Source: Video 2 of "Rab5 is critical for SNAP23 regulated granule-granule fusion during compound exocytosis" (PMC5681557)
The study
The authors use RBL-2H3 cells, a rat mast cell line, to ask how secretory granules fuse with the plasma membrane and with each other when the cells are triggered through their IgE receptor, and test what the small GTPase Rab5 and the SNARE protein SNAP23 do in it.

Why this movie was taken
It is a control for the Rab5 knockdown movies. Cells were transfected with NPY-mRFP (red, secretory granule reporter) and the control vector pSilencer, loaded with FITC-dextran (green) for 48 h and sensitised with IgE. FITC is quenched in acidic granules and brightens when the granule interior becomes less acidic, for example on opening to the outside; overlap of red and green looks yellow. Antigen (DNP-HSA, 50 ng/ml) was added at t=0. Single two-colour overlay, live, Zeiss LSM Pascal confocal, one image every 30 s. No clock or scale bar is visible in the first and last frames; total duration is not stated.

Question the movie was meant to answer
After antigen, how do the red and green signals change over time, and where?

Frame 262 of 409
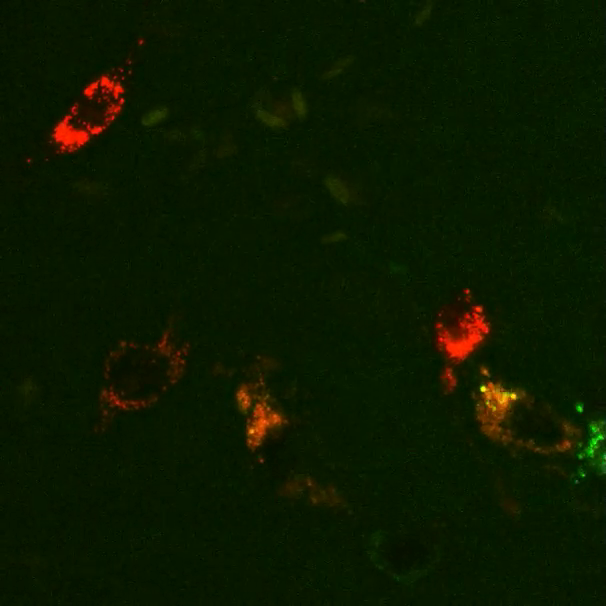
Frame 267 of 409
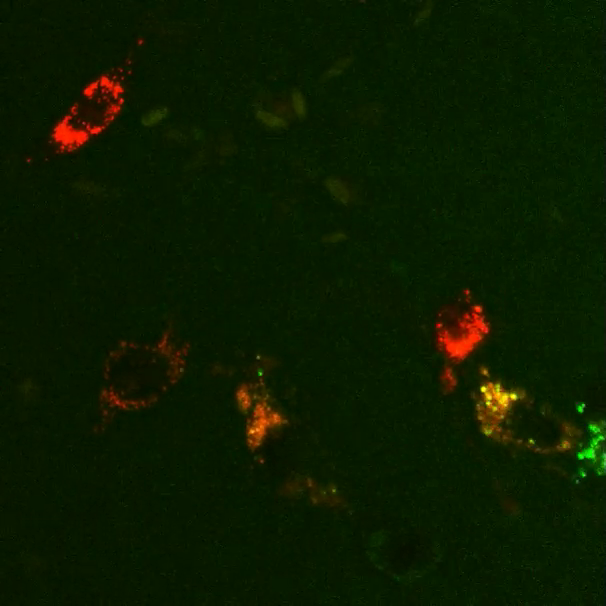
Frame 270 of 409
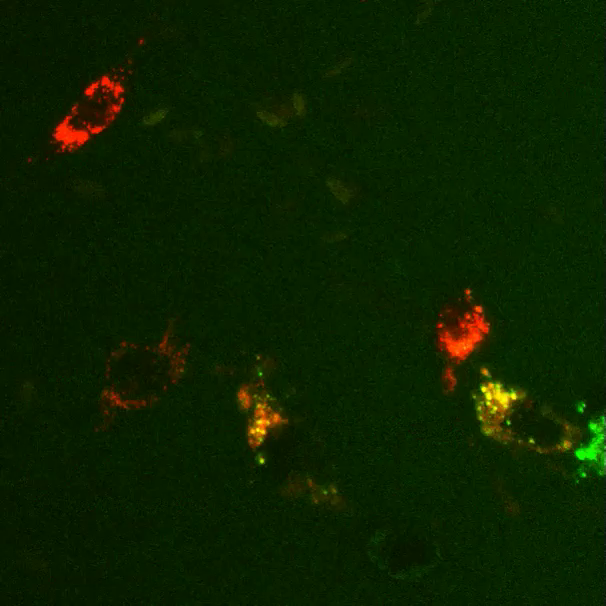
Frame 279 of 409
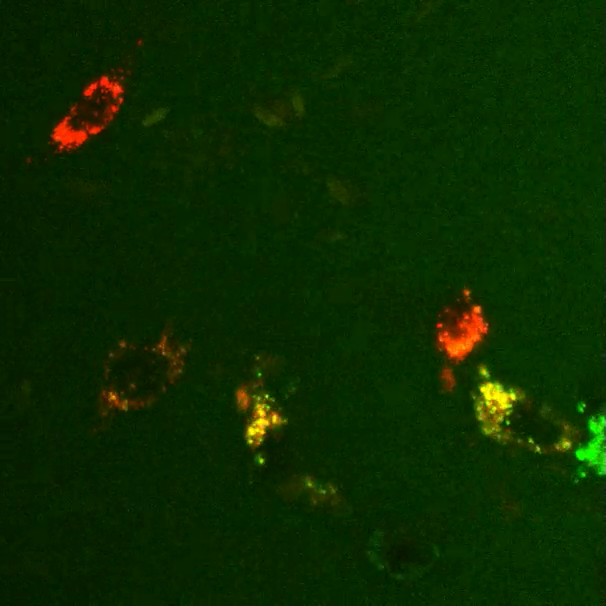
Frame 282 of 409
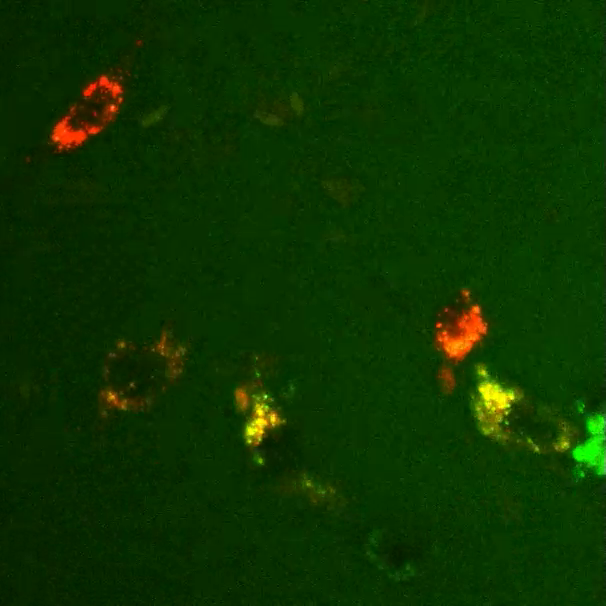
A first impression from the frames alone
The medium becomes FITC-fluorescent before any visible granule responds, then the cells respond. The frames show the cell-free field brightening in FITC by about 233-244, before the first granule flare (254-256). The rise is stronger on the FITC-rich neighbour's side (279) and roughly even by 302. Cell interiors and probable nuclei gain less, so this is not a simple detector change. Inference: something arrives or spreads before the local response. It could be dextran released by earlier responders outside the view, carrying a paracrine signal. It could be slowly mixing antigen, or a pH change or added weak base that brightens residual dextran in the medium and neutralises granules. The last would mean the FITC rise is not necessarily exocytosis. The abrupt, granule-by-granule flares fit a weak base less well, since it should act on all acidic granules together.

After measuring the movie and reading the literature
Medium glows green before any granule visibly does
In one mast-cell movie the fluid around all eight measured cells begins to glow green 8 to 15 recorded time points before those cells' granules light up, and it becomes brighter than the granules in view seem able to explain, so the source of the glow is uncertain and may lie outside the picture.

What is missing comes first: no cell-free dish, wash record or raw channels are available, so where the dye comes from and what starts the cells cannot be tested here.

FITC-dextran sits quenched in acidic granules, brightens when a granule opens, and is then diluted outside. One expects granules to flare first and the fluid to glow later. In this movie the order is reversed: around 8 of 8 cells the local medium rises 8-15 recorded time points before the cell does. The medium leaves baseline at about frame 201, the first granules rise at frame 257. During the lead no excess of flares is detected. Synthetic flares of 40 grey levels are found 200 times in 200, but flares of 20 only 32 in 200, and the paper's ordinary fusions last under 5 s against 30 s between images. 'Before any visible granule' is therefore correct; 'before any secretion' is not shown.

The glow is outside the cells: early on, nuclei gain about 25-50% as much as medium. Later they gain 54-89%, so haze blurs the exclusion. The first reader's gradient needs correcting. The lead is even across the field; a broad right-hand slope appears later, peaks at tp 68-70 and is gone by frame 309. It is not a halo around the FITC-rich neighbour.

The authors plot this medium curve in Fig. S2b and read it as probe release. Their plot already shows the medium climbing first. The observation is therefore in print; its meaning is open.

The visible cells look too small a source. The medium's gain in the imaged plane is 17-29 times the cells' green excess, and still 6-7 times if all green in the cell boxes is counted, haze included. Five of six clearly red cells end redder than they began and one is at 0.94, so bulk loss of NPY-mRFP is not seen, although neutralisation could mask some. I favour dye from outside the view, at about even odds. The authors' release reading, including a clump out of frame, keeps about 30%.

A travelling trigger is weak. The right-to-left order gave rho -0.76 in one measure, but -0.64 to -0.69 (p 0.06-0.09) in three others, and almost nothing without the two rightmost cells. Cells also start at very different medium levels. The sustained green with rising red resembles ammonium chloride in Video 6, but there the granules switch together and the medium does not change.

The only fair comparison, the knockdown Video 6, has flat medium. That favours the authors' Rab5 reading as much as a one-off of this chamber, and it counts against leftover dye as a general feature.

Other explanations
1. Probe released by exocytosis (authors' reading), about 30%, including a responding clump outside view. For: antigen-triggered, medium and cell rises overlap, absent in the Rab5 knockdown (Video 6), brief or dim early release could be missed. Against: budget; no local source early; NPY-mRFP in 5 of 6 clearly red cells ends above baseline (1.08-1.39x; TL 0.94x), so no bulk red loss is seen, though a pH-driven red rise could hide some loss.
2. Late weak base or solution addition, about 10%. For: sustained green with rising red resembles NH4Cl in Video 6 (red 67 to 86). Against: there, granule t50s lie within tp 101-103 and medium is unchanged; here cells spread over about tp 64-72 and the medium leads. None is stated for Video 2.
3. Paracrine signal from unseen responders triggering these cells, about 5%. Timing allows it; the right-to-left order does not hold up: rho -0.76, p 0.03 in one measure, but -0.64 to -0.69, p 0.06-0.09 in three others, and only -0.12 to -0.24 without the two rightmost cells. Cells also start at different local medium levels (21-79% of final), so there is no common threshold.
4. Detector gain or focus, under 5%. Unequal regional changes reject gain. Focus may move (red sags before tp 67), but a few microns cannot lift medium from black level to 66.

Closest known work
PMC5681557 (opened; source, nearest): same medium rise, plotted and read as probe release. Left as new: the lead counted per cell, the shape of the gradient, and the dye budget.
PMC6048188 (opened, keyword passages): NPY-luciferase bursts from RBL-2H3 about 90-120 s after antigen that diffuse away; there the signal starts at the cell, not in the medium.
PMC9497870 (opened, keyword passages): NPY-mRFP appears in the supernatant within 15 min of IgE-dependent triggering, peaking at 45 min; here the red stays in the cells.
PMC4854833 (opened, keyword passages): P2X7 receptors degranulate human mast cells; makes a paracrine route possible, shows no wave.

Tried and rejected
Detector gain or offset (unequal gains, red flat); halo around the right-edge cell (even early, flat in y later); hidden bright flares in the lead (none in excess; injections of 40+ found 200/200, of 20 only 32/200); right-to-left triggering wave (not robust without two cells); NH4Cl alone (Video 6 medium unchanged, but it had little visible dye). Single-granule t50 values cluster at tp 68 and 73, perhaps keyframes, so cell-level onsets are used. The red ratio for the bottom cell is meaningless because it has almost no red. The previous draft's claim of a right-to-left order and of red rising in most of all cells is narrowed here.

